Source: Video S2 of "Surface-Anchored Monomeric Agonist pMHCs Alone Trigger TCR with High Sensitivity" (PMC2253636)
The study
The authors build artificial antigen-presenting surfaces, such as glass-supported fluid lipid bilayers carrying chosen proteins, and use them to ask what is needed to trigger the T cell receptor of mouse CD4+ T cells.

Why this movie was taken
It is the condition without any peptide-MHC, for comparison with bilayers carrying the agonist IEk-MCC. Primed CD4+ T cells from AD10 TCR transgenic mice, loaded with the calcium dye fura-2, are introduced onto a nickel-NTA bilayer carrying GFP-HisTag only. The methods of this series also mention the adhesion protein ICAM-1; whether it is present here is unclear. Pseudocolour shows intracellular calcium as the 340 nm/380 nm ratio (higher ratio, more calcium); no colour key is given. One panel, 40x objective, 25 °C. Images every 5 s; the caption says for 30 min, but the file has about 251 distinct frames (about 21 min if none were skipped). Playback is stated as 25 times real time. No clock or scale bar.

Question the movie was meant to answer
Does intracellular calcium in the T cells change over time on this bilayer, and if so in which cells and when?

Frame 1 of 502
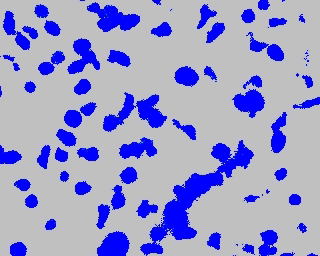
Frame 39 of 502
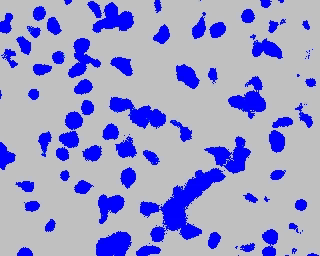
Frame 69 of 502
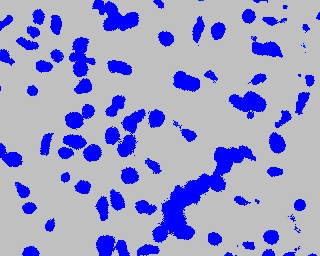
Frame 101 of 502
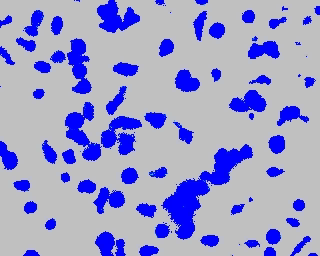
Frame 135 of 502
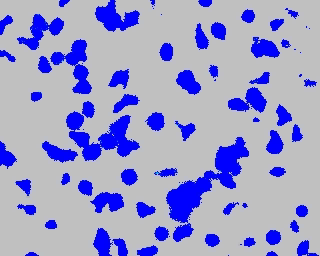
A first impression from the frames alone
One T cell keeps its tail on the same spot of a supposedly fluid bilayer for most of the movie. Seen: the tip of the process returns to nearly the same place in most sampled frames from 1 to about 486 (about 20 min, longer than the 12 min in the summary). Meanwhile the body pivots, draws up to it, sends out arms and rounds. A round cell below the central group also stays put, so the stage is stable. Established: a tether to freely diffusing lipid can follow the cell but cannot resist a lateral pull for long. Inference: the tip is held by something immobile, such as a bilayer defect, exposed glass, an immobile nickel-lipid patch or a neighbouring structure not displayed. If so, the cell also tests a surface other than the intended fluid one, and even that does not raise calcium in its body.

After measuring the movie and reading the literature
Three T cells keep tails on one spot
On an antigen-free artificial membrane, three tracked T cells kept the tip of a tail at nearly one place for many minutes while the rest of the cell moved about it; why the tail stays was not tested, and ordinary stickiness of this membrane is the likeliest reason.

Cause first: nothing in these files tests what holds the tail. FRAP or interference reflection at the tip, nickel stripping and LFA-1 block would be needed.

The observation holds. The tailed cell's mask covers the same spot in 251 of 251 distinct images. Where it is not merged with a neighbour (237 images) its tip wanders 2.5 px RMS and its centre 4.9 px. The tip's displacement shows no steady rise from 5 to 15 min, while the body's keeps growing. Drift of round cells is 0.5-2.5 px per axis. It is not one unchanging tail: the spot is at times the corner of a broad body, and by frames 495-501 the cell has rounded over it. Several measures weaken the case. The tip estimate jitters more between images than the centroid (path 249 v 176 px), its largest excursion is 11.2 px, the steadier estimator is biased towards the spot, and a windowed detector flags the pin only in the middle of the movie.

The cell is not alone. A search found 28 persistent cores, 6 off-centre; three of the six, including this one, were tracked and viewed as tails. One of the three, at the left edge, is confined as a whole. Three others were not checked. Agonist movies S1, S3 and S4 gave 0, 1 and 3 unchecked candidates, so repetition elsewhere is not shown.

A bilayer defect is not required. The authors say T cells adhere spontaneously to nickel-NTA bilayers, probably by charge, and the series includes ICAM-1. Nickel lipid alone holds Jurkat cells, mostly even after albumin blocking. Many bonds share drag in a fluid membrane, and a cell held only by its tail can put little net force on it. My estimate from the paper's diffusion coefficient is that tens to hundreds of bonds make the tail the slower end and a few thousand hold it within a micrometre or two; these numbers are inferred. The confined tip suits an immobile element too, and the paper's near-complete FRAP was not done in this field. I put ordinary adhesion at 55% and an immobile patch at 25%.

The first reader's further claim, that a second surface is tested without raising calcium, is unproven; the display is almost wholly one blue, so small changes may be hidden.

The nearest paper opened shows T cells on ICAM-1 keeping the trailing edge attached when calpain 2 or calcium entry is blocked. What remains new is modest: three untreated cells doing something like it on this bilayer.

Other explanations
1) Immobile bilayer defect, bare glass or immobile protein/nickel patch at the tip (first reader): 25%. For: confined tip. Against: FRAP of the preparation near complete, no visible defects, only the expanded area used (Fig 1B,C). Not excluded: this field was not FRAPed, and half the bilayer is deliberately collapsed during preparation. No test here separates it from the first explanation. 2) An undisplayed object (dead cell, debris, shed membrane below the display mask): 10%. For: the display hides dim objects; a neighbour touches this cell at times. Against: no persistent blob at the spots in the frames viewed. 3) Artefact of picking the fixed point of a cell that hardly travels: 10%. For: of 42 tracks of 5 min or more, median net displacement is 4.4 px and 12% exceed 14 px, so persistent cores are common (28), and (19,184) is itself confined. Against: the cores of the named and (151,208) cells lie 1.2 cell radii from the centroid.

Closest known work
Nearest, opened: PMC2994845. T cells on ICAM-1 whose calpain 2 or calcium entry is blocked keep the trailing edge on the substratum and elongate as the front advances. Same: attached tail, moving front. Differs: ICAM-1 substrate and drug or siRNA, and untreated cells release; here untreated cells on a bilayer at 25 C. PMC7859345 (opened): nickel lipid alone holds Jurkat cells and can trigger calcium; no tail behaviour in passages read. PMC12993941 (opened): immobile ICAM-1 in bilayers changes synapse and activation. PMC8538285 (opened): Jurkat chemotaxis on mobile v immobilised ICAM-1. PMC3428288: abstract only. Left as new: only that three untreated cells on this bilayer show it.

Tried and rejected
First tail track jumped to a neighbouring round cell near frames 241 and 257 and its tip spread is discarded; replaced by an overlap-linked track that flags merges. Drift: round cells (129,175) and (218,30) shift 0.5-2.5 px per axis between first and last 20 images, not in a common direction. Largest image-to-image changes fall at file positions 30, 220 and 308 and were not examined further. Comparing S2 with S1/S3/S4 as evidence that agonist frees tails was rejected: activated cells round up and masks are noisier, and S4 has 3 whole-movie hits.

